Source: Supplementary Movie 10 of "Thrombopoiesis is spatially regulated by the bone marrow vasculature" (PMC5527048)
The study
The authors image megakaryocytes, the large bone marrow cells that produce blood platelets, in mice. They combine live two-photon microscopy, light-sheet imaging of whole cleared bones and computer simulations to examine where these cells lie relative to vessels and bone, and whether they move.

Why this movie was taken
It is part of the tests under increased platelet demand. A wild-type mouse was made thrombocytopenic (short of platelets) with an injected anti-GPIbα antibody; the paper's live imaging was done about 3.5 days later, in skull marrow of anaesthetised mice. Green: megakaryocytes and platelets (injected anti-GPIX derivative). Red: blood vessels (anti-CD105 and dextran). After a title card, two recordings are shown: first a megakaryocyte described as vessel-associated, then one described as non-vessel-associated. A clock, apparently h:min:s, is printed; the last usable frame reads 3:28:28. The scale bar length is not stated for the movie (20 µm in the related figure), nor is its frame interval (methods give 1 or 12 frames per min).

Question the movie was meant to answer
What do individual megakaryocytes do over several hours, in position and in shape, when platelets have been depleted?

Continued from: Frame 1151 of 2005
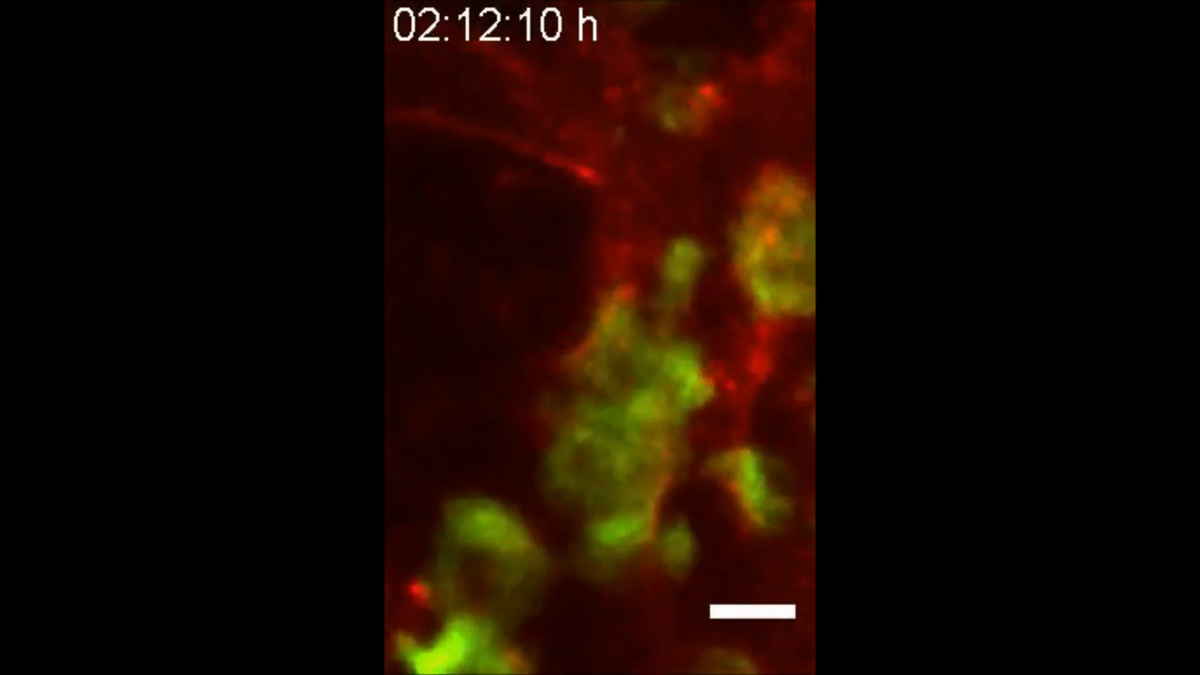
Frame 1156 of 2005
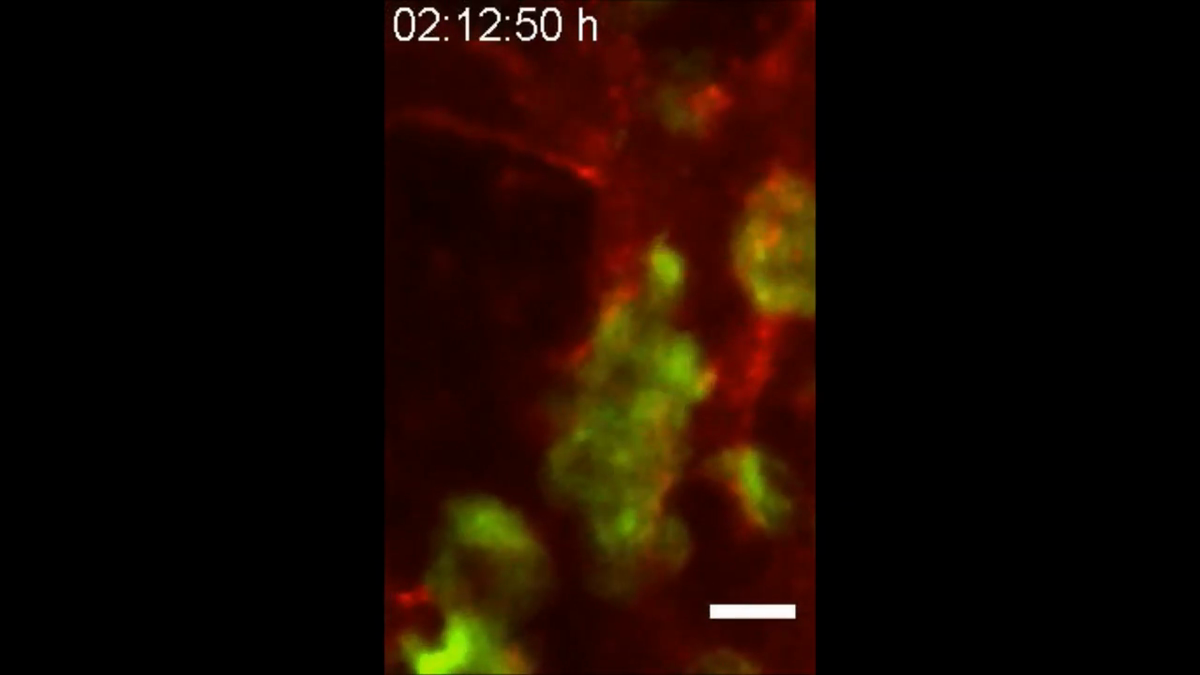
The central megakaryocyte's new process is flexible and mobile, while the cell body stays anchored. In 40 seconds its knob swings sideways by about 4 µm, away from the right-hand megakaryocyte, and becomes more compact and more strongly GPIX-labelled. A dim stalk still joins it to the body. The broad lobe below it, on the same flank, shifts about 2–3 µm in a similar direction.

The sinusoid wall, the right-hand megakaryocyte and the small neighbour barely change, so this is local movement, not drift or a whole-field depth change. That strengthens the case for a real process. The process does not lengthen, and the swing is faster than the roughly 1 µm/min elongation reported for cultured proplatelets. Blood flow probably bends it, perhaps with some cytoskeletal contraction, and the brighter knob may partly reflect tilting into focus. No piece detaches, so release is still not shown.

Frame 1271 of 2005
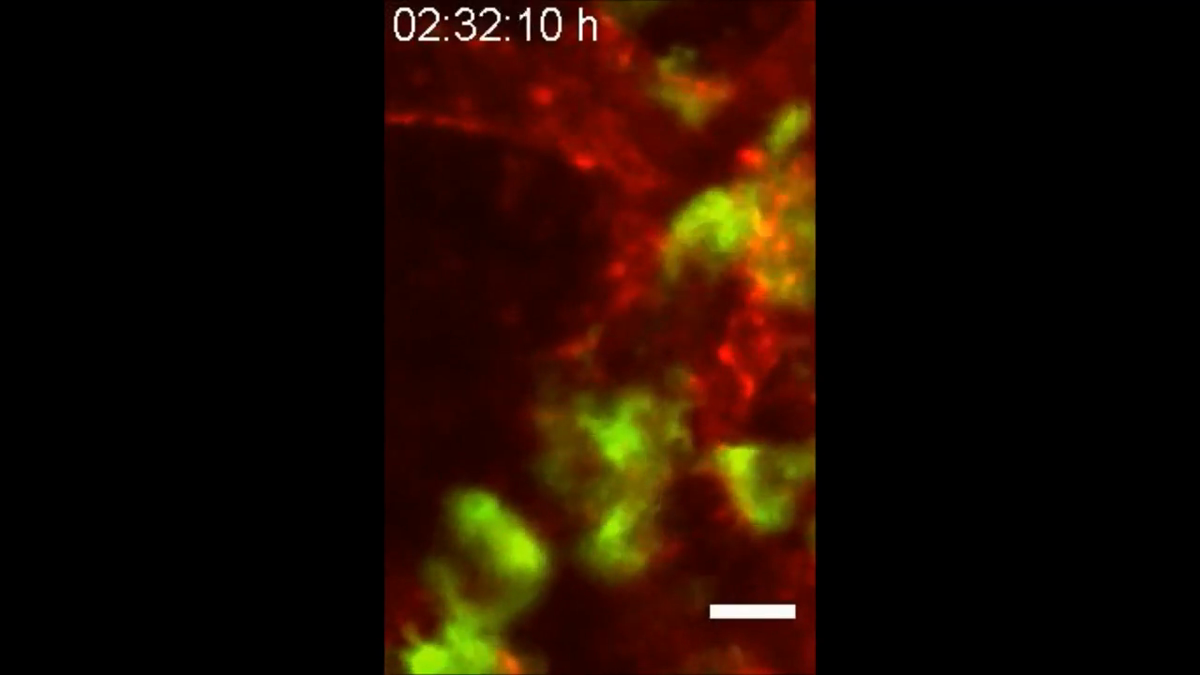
The central megakaryocyte appears to shed pieces of its process repeatedly here while its main body stays anchored. The knob advances about 8 µm by 2:16 and is still present after a whole-field depth change at 2:16:50. Forty seconds later, with no further depth change, it is gone, and an elongated GPIX-rich piece about 13 by 7 µm lies on the right-hand megakaryocyte about 17 µm away, its tail pointing back to where the knob had been. It streams along that cell and leaves by 2:19. A second, dimmer knob forms by 2:20 and is replaced within a minute by a similar streak, which stretches past the right-hand cell by 2:23. A third outgrowth, a cone tipped with bright GPIX lobes, lengthens until 2:26:50, then swells across to the right-hand cell and is drawn by 2:28 into a streak about 35 µm long and a lobe, joined by thin strands. By 2:32 that lobe is a compact cap beside the right-hand cell, about 20 by 13 µm, with a dim gap of 20–25 µm between it and the body.

The repeated cycle of bulging, stretching and loss in one direction fits membrane pulled off by sinusoidal flow into pieces far larger than platelets. In other work, however, shear alone did not explain where such protrusions were severed [PMC6211653]. Severing is still inferred, since a link may persist out of plane. GPIX material passing the right-hand cell, or belonging to it, could mimic part of this.

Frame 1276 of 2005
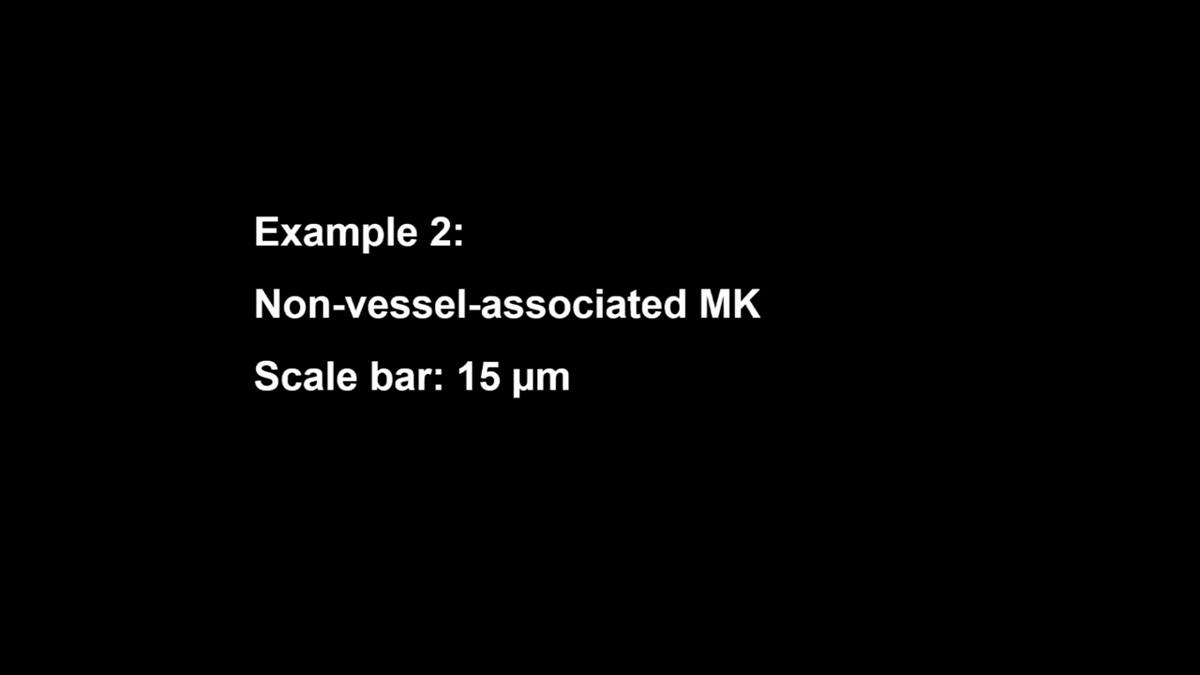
The first recording has ended with the vessel-associated megakaryocyte still anchored after about two and a half hours. It reshaped toward the vessel and, in the last quarter of an hour, apparently lost several large pieces, though severing was not proven. No tissue is visible on this card, so the second cell's state cannot yet be judged.

A megakaryocyte away from a vessel is the stronger test of the migration model, because it has a gap to close. In other work, CXCL12 can attract megakaryocytes toward sinusoids; if platelet shortage recruits this cell that way, its whole body should advance steadily toward the CD105-lined wall. Small back-and-forth shifts, or surface reshaping around a fixed centre, would argue against travel. Marrow sinusoids are closely spaced, so a process might reach one without the body moving. The cell could also touch a vessel above or below the imaged plane. The scale bar is now 15 µm, so distances must be rescaled.

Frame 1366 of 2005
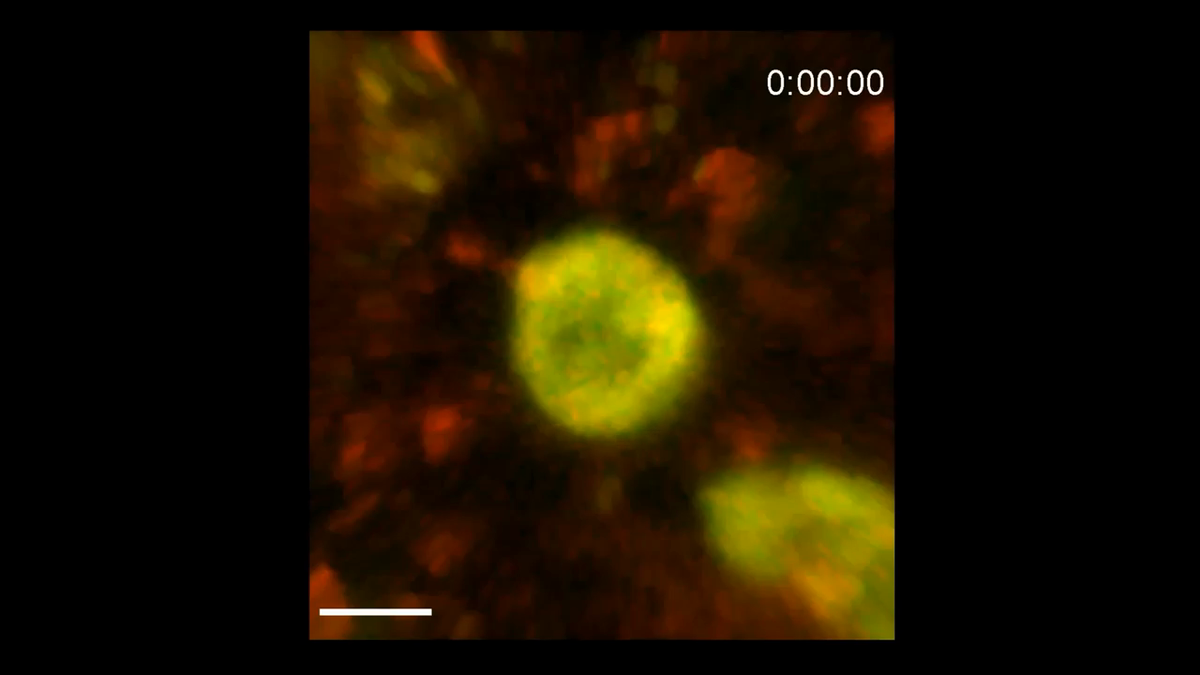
The second megakaryocyte starts out round and compact, with no process and no clear front or rear, so nothing yet suggests a cell crawling toward a vessel. It is about 25–28 µm across by the 15 µm bar, a size that fits a polyploid cell. Its anti-GPIX label forms a broad, smooth band around a dimmer core, probably the nucleus. Deep surface folds or demarcation membranes open to the outside could account for the band's width.

No continuous sinusoid wall borders this cell, in keeping with its non-vessel-associated label. The nearest vessel-labelled structures are patches, some within about 5 µm, which could be vessel segments or dextran-loaded phagocytes. Vessel-channel signal also covers the megakaryocyte itself, probably from spectral bleed-through or overlap in depth, so my earlier use of such overlap as a sign of contact was weak. A second megakaryocyte about 10 µm away offers a reference for separating true movement from tissue drift.

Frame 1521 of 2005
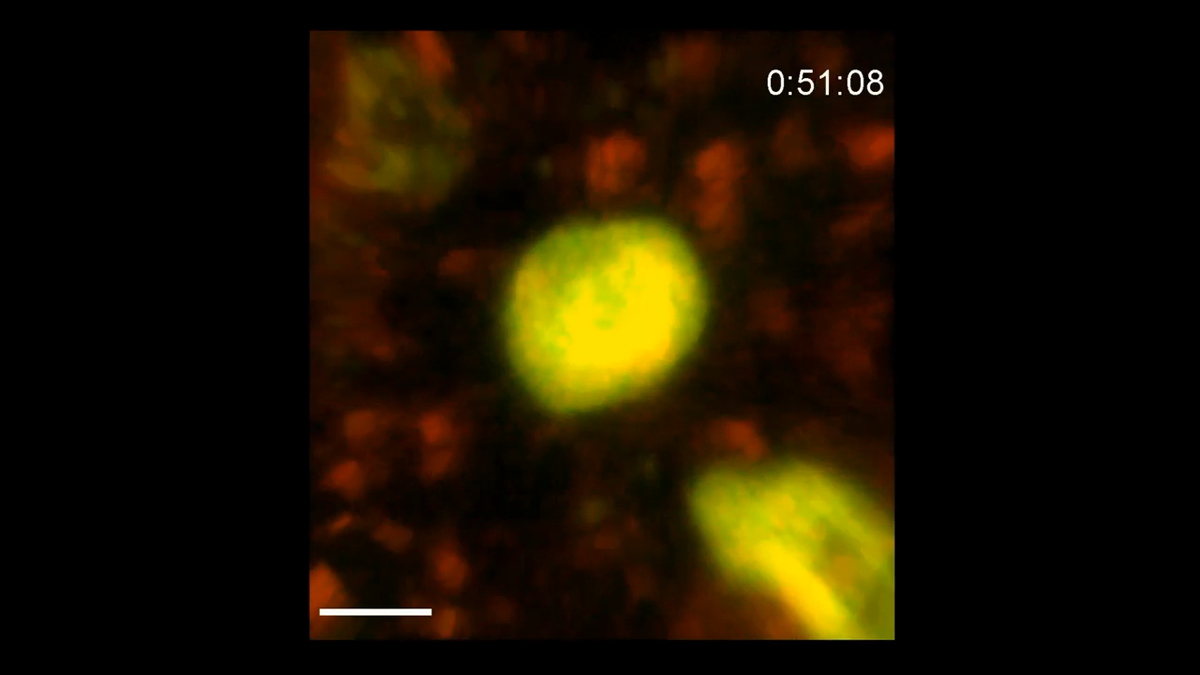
The second megakaryocyte stays compact for 51 minutes, with no process and only a small displacement. Its body moves about 2 µm one way, then back by about 5 µm between roughly 24 and 40 minutes, ending about 3 µm from its start. Vessel-labelled patches across the field and the other megakaryocytes share about 3 µm of that jump, so most of it is tissue shift. Against these surroundings, however, the cell has moved about 4 µm, toward the vessel-labelled patches nearest it. Slow displacement, pressure from neighbouring cells or a change of depth could each produce so small a shift. The outline flexes between round, oval and blunt-cornered, as a soft cell might in crowded marrow.

The main change is inside: from about 34 minutes, label builds up on one flank and fills much of the dim core. Demarcation membranes or internalised antibody could be gathering there, but the neighbouring megakaryocyte also gains a strongly labelled band, so a change of optical depth is at least as likely. The vessel-channel signal rises with GPIX inside the cell but not in the surrounding patches, which supports bleed-through, though dextran uptake is possible.

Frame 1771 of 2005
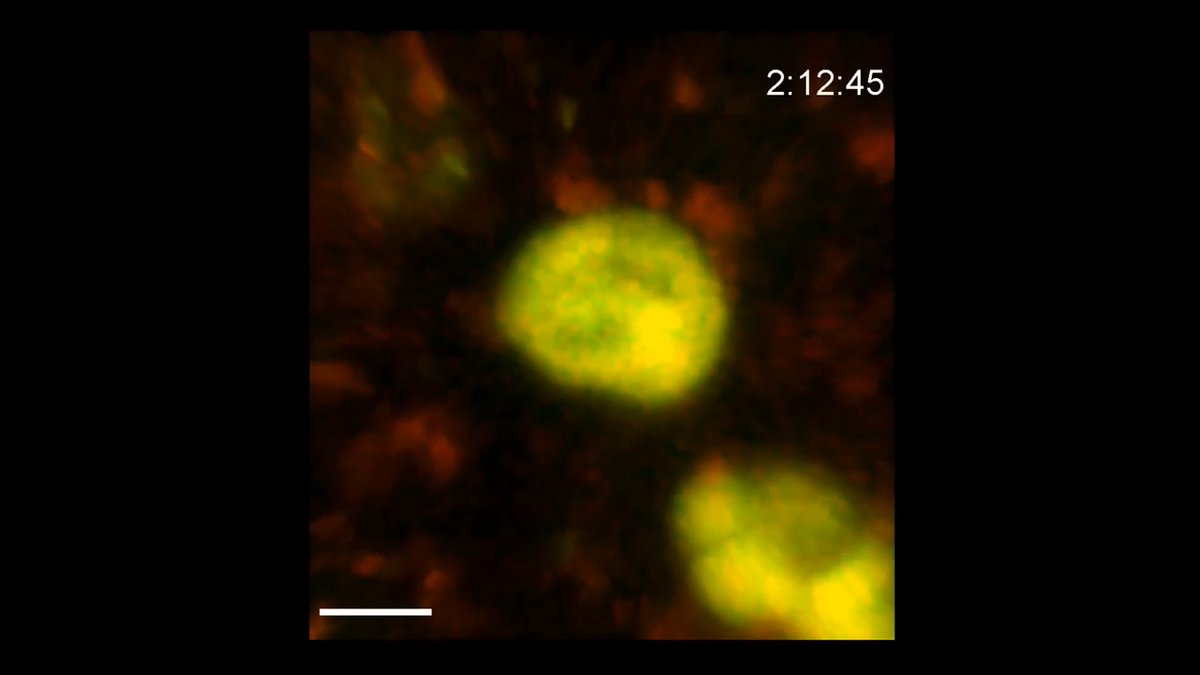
The second megakaryocyte changes shape markedly without extending a process, and it shifts a few micrometres against its surroundings. Its centre strays about 4–6 µm by 1:18–1:46, then returns to about 2 µm from where this interval began. The tissue around it shares only part of that excursion and then drifts the other way, so relative to the vessel-labelled patches and the other megakaryocytes the cell is displaced by nearly 5 µm. It could be creeping, or squeezed along by moving marrow cells.

The body rounds and stretches in turn: a slightly tall oval at 1:18 becomes about 32 by 25 µm along a different axis by 2:00, then a blunter, lopsided form by 2:12. Cortical actomyosin or pressure from moving marrow cells could cause this. The dense GPIX region stays on one flank until 1:46, breaks into streaks around a dim band at 2:00, then reappears on the lower flank. Demarcation membranes may be shifting around a lobed nucleus, but the neighbour also becomes lobed and the faint third megakaryocyte dwindles, so depth change contributes to these changes and perhaps to the displacement.

Vessel-labelled patches now abut the cell. They moved toward it with the rest of the tissue while the cell did not follow, so the gap did narrow, but none of these patches forms a continuous sinusoid wall.

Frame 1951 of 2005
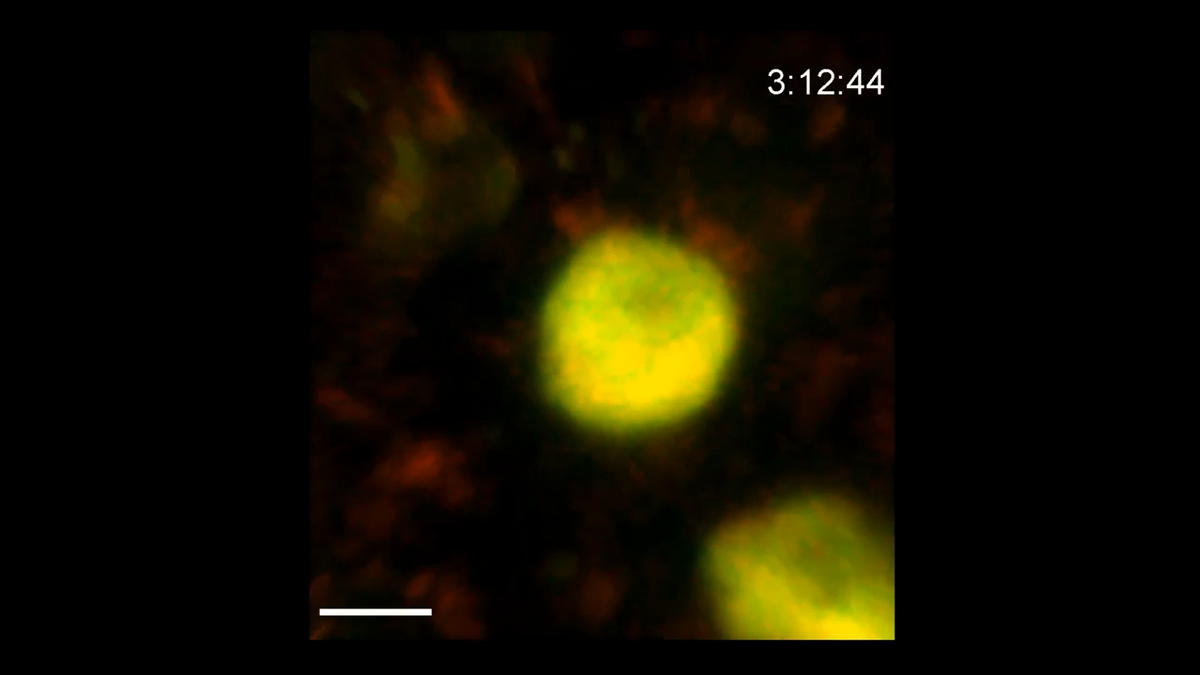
The second megakaryocyte rounds up and still neither migrates toward a vessel nor extends a process. It is widest at 2:33, about 31 by 26 µm, and nearly circular at 27 µm by 3:02, with only slightly less projected area, so it probably relaxed or was squeezed differently rather than losing a large piece. A shallow dent facing a vessel-labelled patch at 2:43 is gone by 2:52, as expected of a soft cell yielding to its surroundings.

Its centre moves 4–5 µm, mostly after 2:33, but the neighbouring megakaryocyte moves about as far in the same direction and the vessel-labelled patches partly follow, so this is mainly tissue drift.

The dense GPIX patch spreads along the lower flank by 2:43 and fills much of that half by 3:02, leaving a dim zone opposite, probably the nucleus. Demarcation membranes may be gathering on one side, away from the nearest vessel-labelled patches. The neighbour's lobes also merge and its label becomes similarly lopsided, however, so a depth change remains possible.

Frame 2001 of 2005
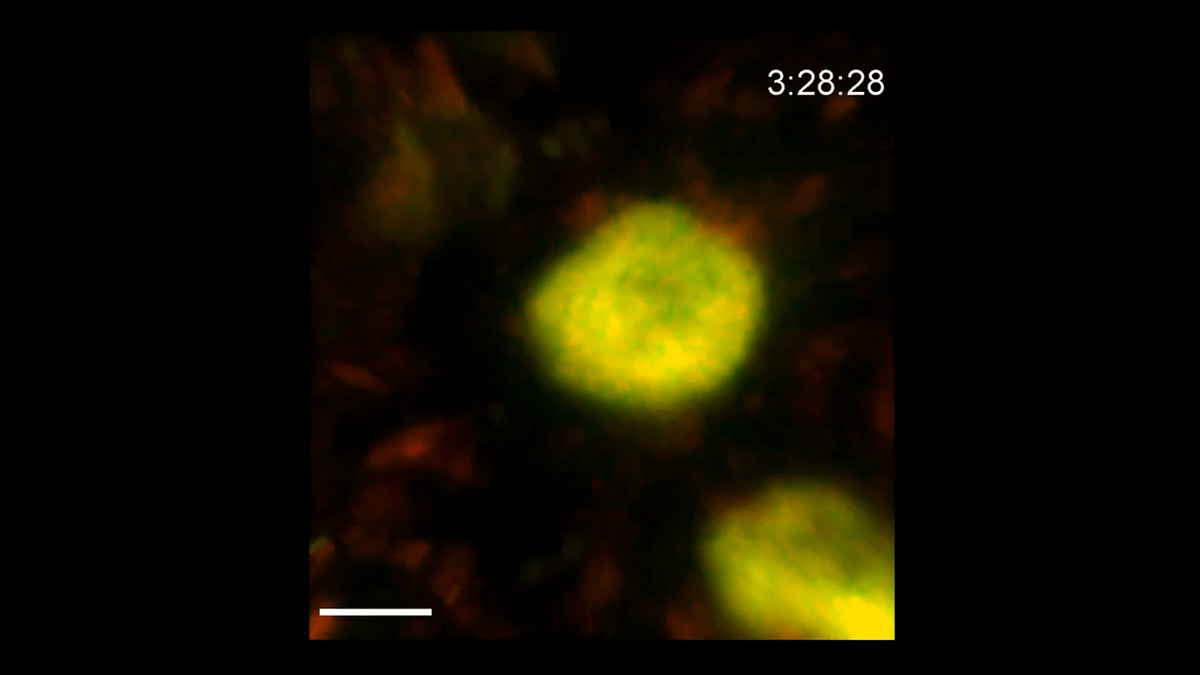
The second megakaryocyte ends the recording in the same neighbourhood, changing shape but not forming a process. Its centre moves about 4 µm, and the surrounding tissue moves nearly 3 µm the same way, so drift explains most of this.

The cell goes from round at 3:12 to flat-sided by 3:18, then oval, then about 31 by 28 µm with a blunt corner and a low bulge between two vessel-labelled patches at 3:28. The bulge is only a few micrometres high and seen clearly just at the end, so it is not evidence of a proplatelet. Cortical contraction or pressure from packed marrow cells could cause such flexing.

The dim zone briefly becomes a cleft at 3:20, perhaps a lobed nucleus turning, and the dense GPIX patch spreads out while the neighbour keeps its own. My suggested one-sided gathering of demarcation membranes was therefore not stable. Over 3.5 hours of platelet shortage, the cell has shifted roughly 10 µm against its surroundings, about a third of its diameter, toward nearby vessel-labelled patches. Most of that came in the first 2 hours 13 minutes and then levelled off, so this is not a steady advance toward a vessel.

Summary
Megakaryocytes make platelets from an internal membrane reserve and, in other work, push protrusions into sinusoids, where pieces go on to form platelets. Antibody-induced platelet loss should raise demand, probably in part through thrombopoietin, although loss of GPIbα can itself lower production of that hormone [PMC7958461].

In the first recording the vessel-associated cell stayed anchored, with body shifts of no more than about 3 µm where optical depth was comparable. Its GPIX-labelled membrane changed pattern for nearly two hours, partly through depth changes. From about 1:54 a lobe rose toward the vessel, and by 2:12 a knobbed process about 20 µm long lay in dextran-labelled space. Between 2:17 and 2:32 at least three outgrowths bulged, stretched past the right-hand cell and were apparently lost, the last leaving a large cap apart from the body.

The non-vessel-associated cell flexed between round, oval and blunt-cornered for 3:28 without forming a process. Its centre ended about 6–7 µm from its start in the image. The surrounding tissue drifted about 5 µm in a different direction, so the cell shifted roughly 10 µm against its neighbours, mostly before 2:13. Slow displacement, passive pushing or a change of depth remain possible.

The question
After platelet depletion, neither megakaryocyte travelled far, and both changed mainly in shape. The vessel-associated cell extended a thick process and probably released several pieces (frames 1151, 1156 and 1271). The non-vessel-associated cell flexed but made no process; its shift against the tissue, about a third of its diameter, brought it nearer some vessel-labelled patches and then levelled off (frames 1366, 1521, 1771 and 2001). Slight approach to a vessel therefore cannot be excluded, but long-range migration did not occur. The paper's recording of an untreated mouse (Supplementary Movie 1) shows a non-vessel-associated cell that also flexes and shifts by roughly 7 µm in just over three hours, so a shift of this size does not need platelet shortage.

The movie answers the question partly. It shows two selected cells over hours, with no untreated control of its own and with changing depth. It cannot exclude migration over days or prove platelet release.

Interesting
First, the vessel-associated cell bulged and lost material in repeated cycles minutes apart, after two hours anchored, in pieces 13 to 35 µm long. This could mean that platelet release comes in bursts of large fragments. I am fairly confident of the repeated bulging and streaming, less of the severing, since some material may belong to the right-hand cell or be passing it. Fast volumetric imaging of sparsely labelled megakaryocytes, with flow tracers, would test it.

Second, the non-vessel-associated cell flexed repeatedly and drifted against its surroundings without travelling far. Cortical actomyosin, or pressure from crowded marrow cells, could drive this. The flexing is probably real, and similar flexing without platelet depletion suggests ordinary marrow behaviour; its cause is unknown. Imaging a myosin reporter with labelled neighbours, then inhibiting myosin, would separate the two.

Third, anti-GPIX label in that cell went from a broad band around a dim core to filling most of the profile. Antibody could be entering demarcation membranes or being internalised, but the untreated cell shows a similar change and depth also varied, so I have low confidence. Three-dimensional imaging with a genetic membrane marker, and a pulse of a second antibody, would distinguish these.

